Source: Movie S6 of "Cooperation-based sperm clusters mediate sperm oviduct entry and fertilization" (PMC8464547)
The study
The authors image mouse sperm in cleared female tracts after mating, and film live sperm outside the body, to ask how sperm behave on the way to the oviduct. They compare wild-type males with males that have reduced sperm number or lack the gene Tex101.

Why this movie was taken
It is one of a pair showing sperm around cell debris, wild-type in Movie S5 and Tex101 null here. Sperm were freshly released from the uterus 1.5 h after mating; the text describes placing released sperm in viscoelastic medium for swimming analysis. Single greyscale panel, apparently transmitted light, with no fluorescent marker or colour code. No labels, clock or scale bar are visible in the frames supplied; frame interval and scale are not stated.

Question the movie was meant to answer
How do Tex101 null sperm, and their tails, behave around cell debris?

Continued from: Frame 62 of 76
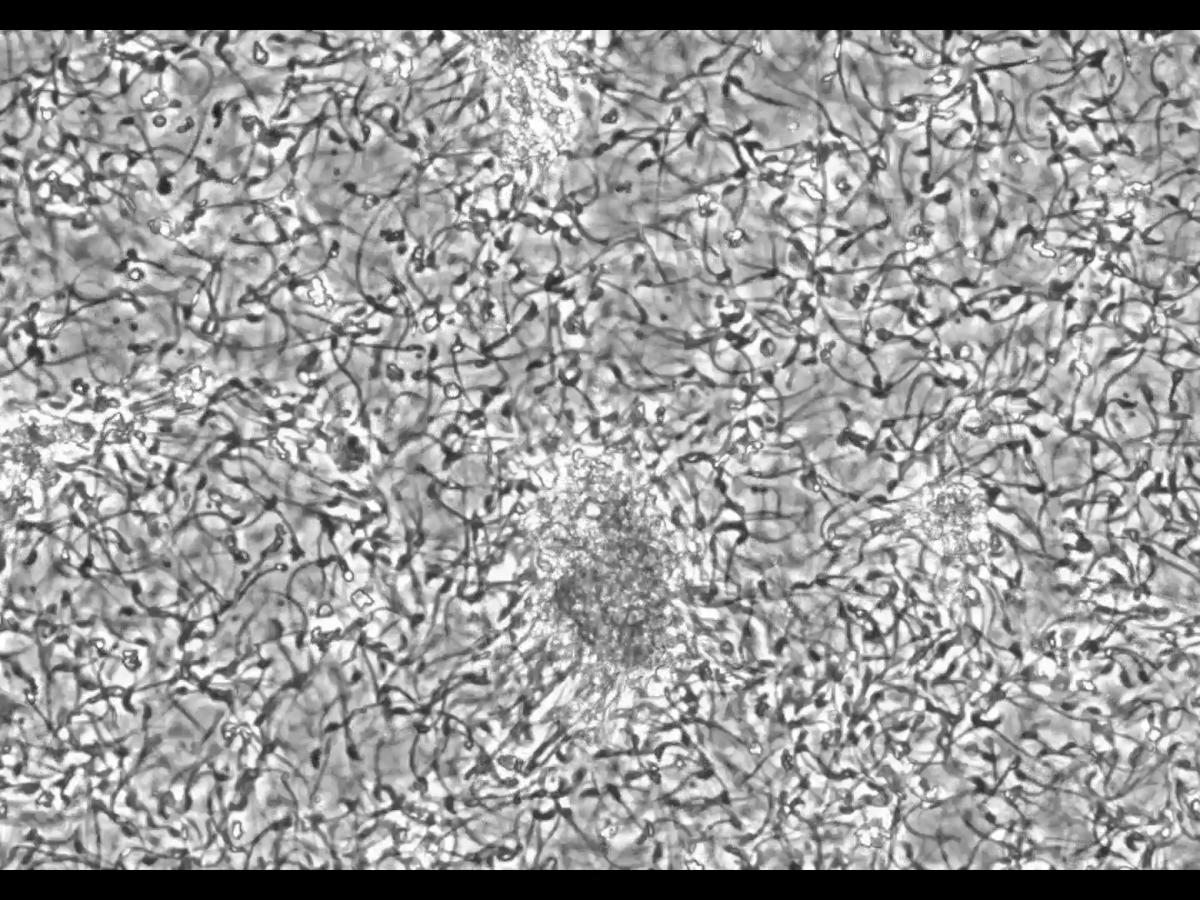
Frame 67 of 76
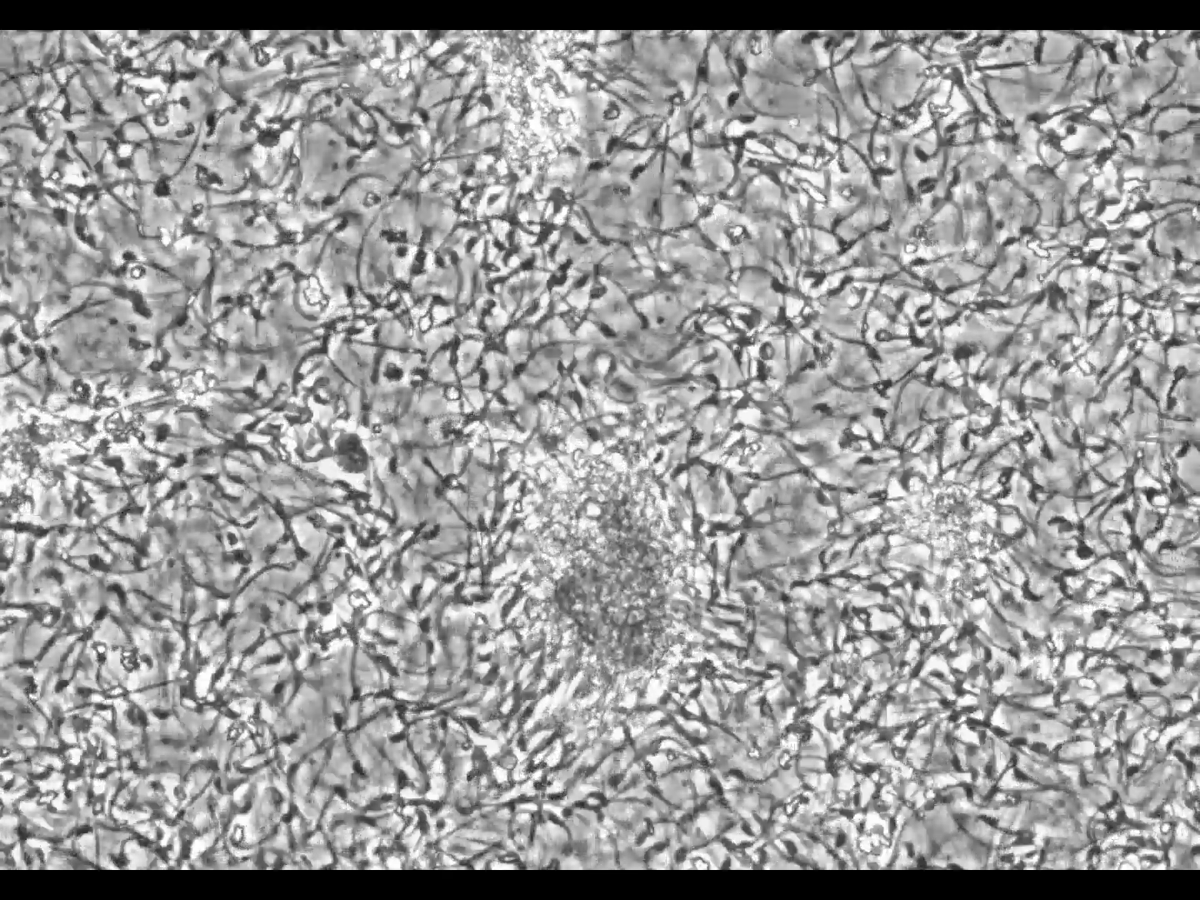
The sperm keep beating around fixed debris, and the smaller clump right of the central one loses much of its brief order. Long tails arc together from its lower side at first, and narrow streaks run from its left. Both give way to shorter, more varied pieces around an unchanged granular core. Retained sperm whose bends no longer match would produce this, as would departure or exchange. A dark head just to the right stays almost in place through the redrawing, so that cell is probably held or weakly motile.

At the central clump, short tails on the lower right again point sideways, while the lower-left streaks become more wavy but still surround the debris. The return of a similar sideways pattern fits retained sperm changing their bends, although it does not show a regular cycle or beating in phase.

The rounded body is clear of overlying tails again, still without a fan. It lies about a quarter of its length or more from where it began, and dark, head-like material crowds its far side. Passing overlap therefore does not explain everything: sperm have probably nudged it along.

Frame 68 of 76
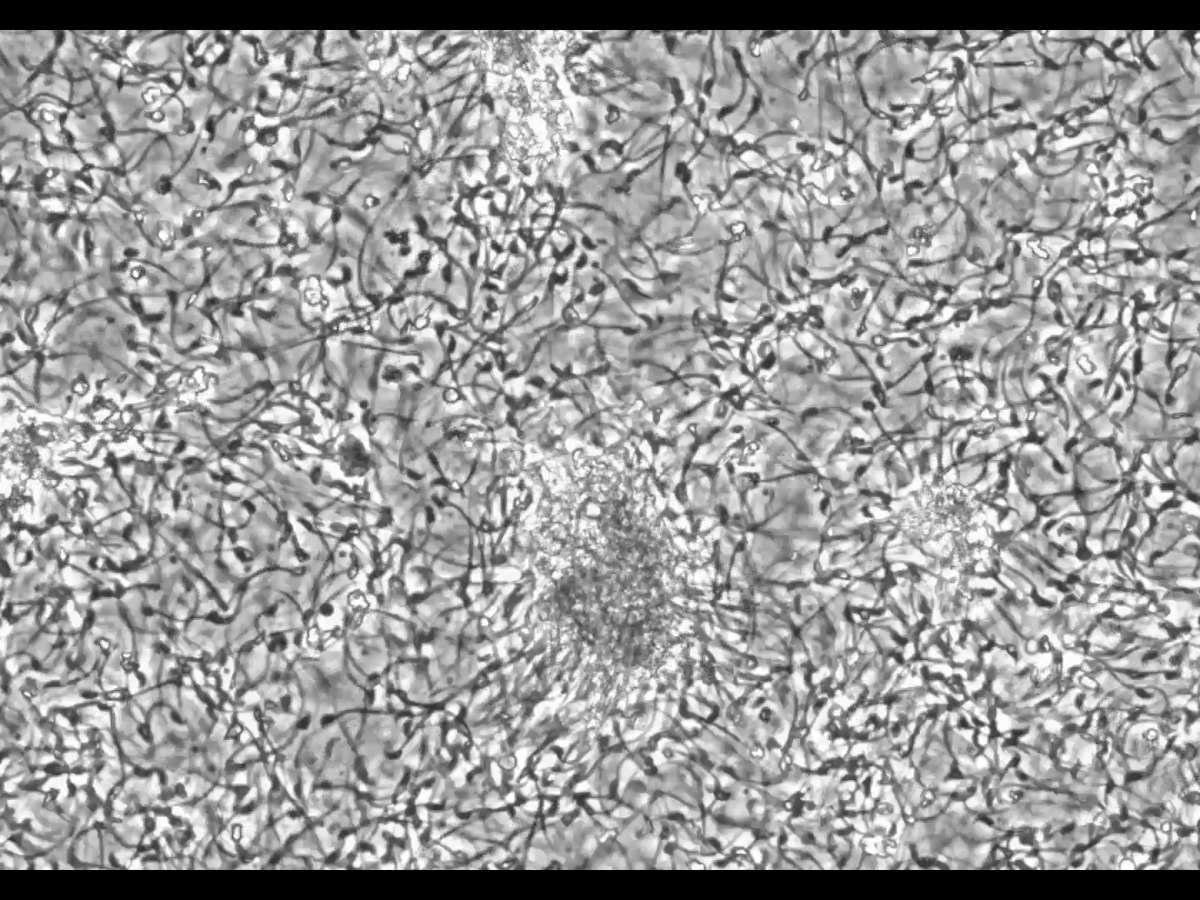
The sperm change bends almost everywhere, yet the debris keeps them locally ordered. Around the central clump, the short sideways tails on the lower right give way to finer, closely spaced streaks pointing down and outward, and the wavy lower-left streaks straighten. The fans now nearly join beneath the debris. This is the largest change between neighbouring images, but the recording skips here, so it is not an unusually quick response. The outward pattern surviving it fits retained sperm swinging into line with crowded neighbours, though exchange is possible and a shared direction does not show shared phase.

Below and to the right of the smaller clump, several tails now run outward side by side with heads at their far ends. This is the strongest outward order yet at this clump, reached where no fan stood one image before.

In the open mesh below the rounded body, most tails are redrawn, but a fine, straight tail and one S-curved tail nearly hold their courses, and a round dark spot, perhaps a head, stays beside a small fragment. These probably include stuck or weakly motile sperm, and their stability argues against fluid drift. The rounded body still has no fan.

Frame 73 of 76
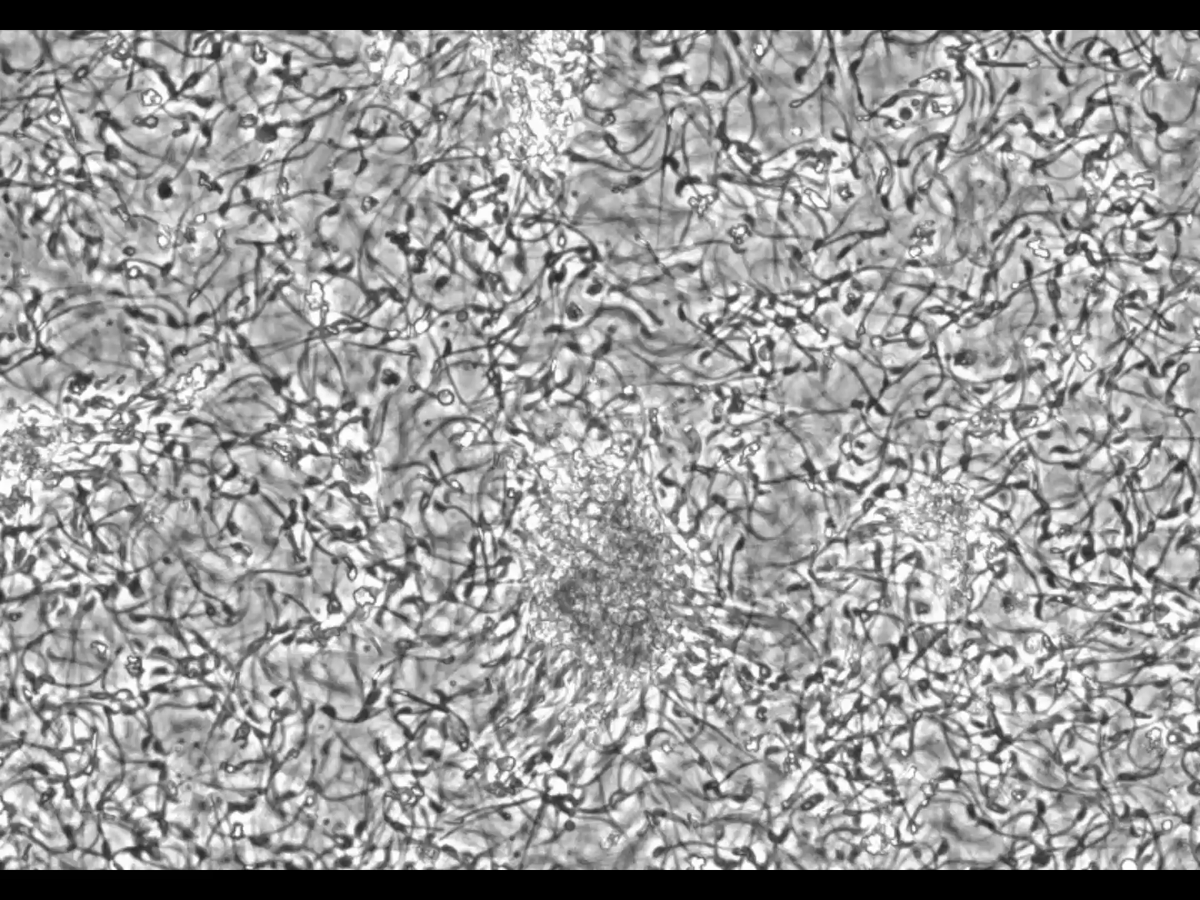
The sperm around the central clump keep their outward order while neighbouring tails take on shared curves. On the lower left, straight streaks become broader, wavy bundles sweeping down and away from the debris, and on the lower right longer tails lie among the finer streaks. Crowding and fluid coupling probably press neighbours into one waveform, but a shared shape does not prove shared phase. At the right margin of the clump, two straight cells stay still, one with its thicker, head-like end pointing away from the debris, so not every cell here need be attached by its head.

Similar ordering is not confined to debris: between the central clump and the mass above it, several tails now run as a wavy bundle where dark heads were clustered before, probably a passing alignment. The side-by-side tails at the lower right of the smaller clump are still there but fewer.

In the open mesh, the straight sperm keeps its place and the S-curved one keeps its head end while its tail straightens, which supports their being stuck or only weakly motile. The round dark spot fades beside its unmoved fragment in the last step. The rounded body looks paler and has shifted further, with sperm crowded on its far side but no radial fan.

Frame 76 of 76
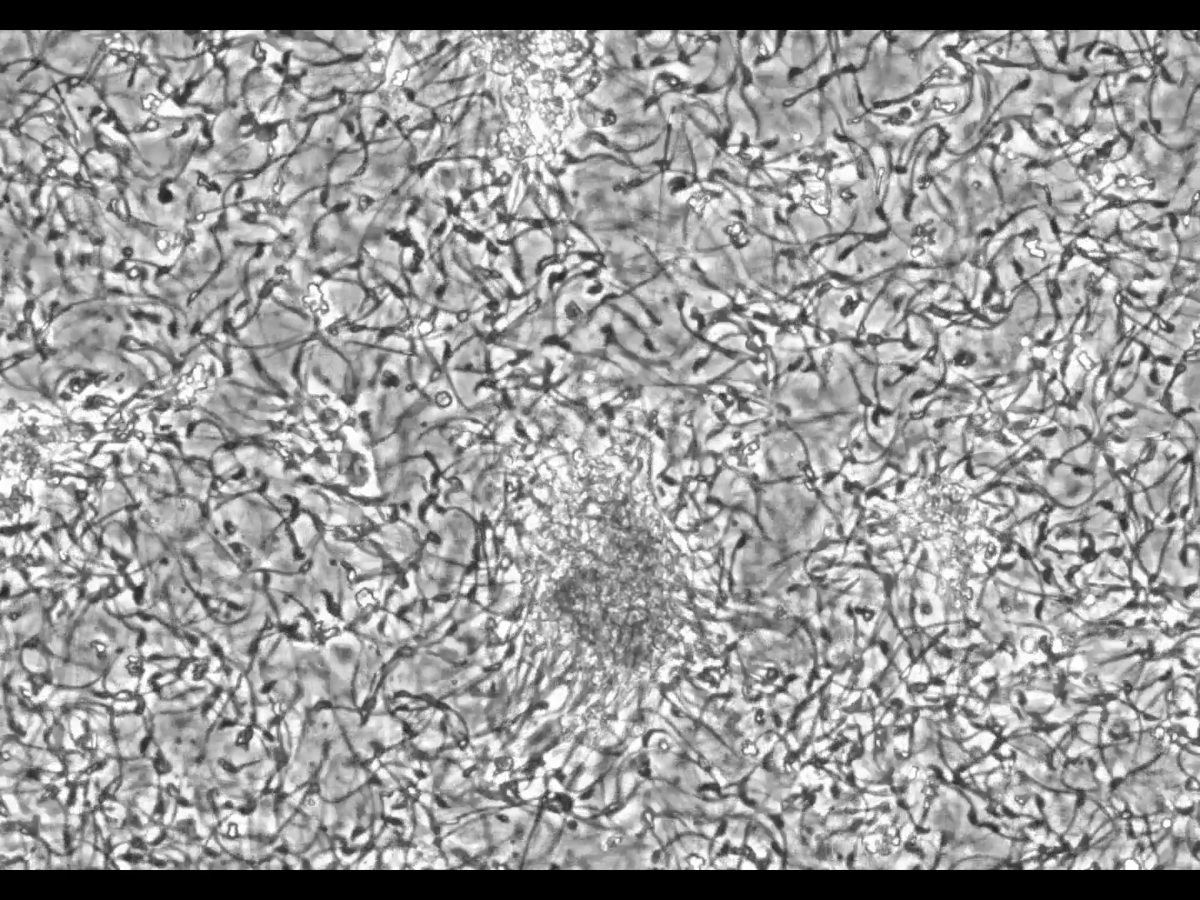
The sperm end the movie still beating and still ordered around the central clump. Tails are redrawn by similar amounts in the last two distinct steps, so beating does not pause or quicken. The lower-left bundles become finer, closely spaced streaks and the long tails on the lower right shorten and scatter, yet tails on both flanks still tend outward. Retained sperm changing their bends would explain this, though exchange remains possible.

The smaller clump loses the long, aligned tails on its right, while a dark head beyond them stays put, supporting a held or weakly motile cell. The wavy bundle above the central clump breaks into separately curved cells, so that alignment was passing. In the open mesh, the straight sperm still holds its place.

The rounded body is now at its palest and lies more than half its own length from where it began, with sperm crowded on the side it has moved away from. Pushing by sperm, loss of focus or damage to the cell could each contribute.

Overall, these presumably Tex101 null sperm are motile and can gather in order at debris, probably through trapping and crowding. The movie does not show phase-locked beating, and any effect of losing TEX101 needs the wild-type comparison.

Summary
Mouse sperm, presumably Tex101 null, beat throughout the movie while the central debris stays fixed. Dynein-driven sliding of axonemal microtubules bends each flagellum. Around debris, trapping or adhesion, crowding and fluid coupling probably turn these separate beats into local order.

At frame 1, tails already fan outward from the lower flanks of the central clump, while most sperm elsewhere cross without a common heading. The lower-left fan lasts the whole movie and is most ordered near frames 32 to 35. The lower-right fan changes more: a long curved bundle at frames 13 and 20, short sideways streaks at frame 43, a dense fan at frame 50, tails arched along the clump's edge at frames 57 and 58, and an outward fan again afterwards. The smaller clump is rarely more ordered than the open mesh, mainly at frames 62 and 68. Retained sperm changing their bends best explain the lasting fans, although exchange remains possible. Many frames are repeats and others are skipped, so sudden changes are mostly gaps. Real time is unknown.

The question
These sperm gather around debris with moving tails that tend outward, and neighbours often share a direction or curve. They do not show a common rhythm. The companion Movie S5, presumably wild-type, looks very different: thick bundles of tails rooted at the debris swing as one, returning to the same bend about every 14 to 19 frames. The same test finds no such rhythm anywhere in the null movie, and would still find the wild-type one if sampled two or three times more coarsely. In other work, sperm clustered in the mouse uterus also beat in synchrony (PMC11584178). So alignment at debris apparently survives without TEX101, whereas synchronous beating of bundles is not seen. This is one clump per movie, the wild-type clump differs in size and shape, frame intervals are unknown and both genotypes are inferred, so the link to TEX101 is suggestive. Head attachment is not resolved, and at least one still cell beside the central clump has its head-like end pointing away (frames 62 to 76).

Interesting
1. The central clump carries fans mainly on its lower flanks, with no measurable outward order above, whereas the wild-type clump has bundles on several sides. Stickiness, clump thickness or local sperm density could differ. The asymmetry is clear, its cause is not. Focal stacks with labelled heads, and rotating the clump, would test this.

2. The rounded body never gains a radial fan, although tails cross it. From about frame 43 it fades and moves, by frame 76 more than half its own length, away from a side where sperm crowd. Sperm probably push it, and focus or cell damage may explain the fading. Confidence is moderate, with only one such body. Coated and uncoated beads, free or fixed, and a viability dye would test it.

3. Why would neighbours align but not beat together? Lost TEX101 could alter surface contact between sperm, perhaps through other membrane proteins, or this clump may simply hold too few cells. Confidence is low. High-speed imaging of sparsely labelled tails at clumps of matched size would measure phase in both genotypes.

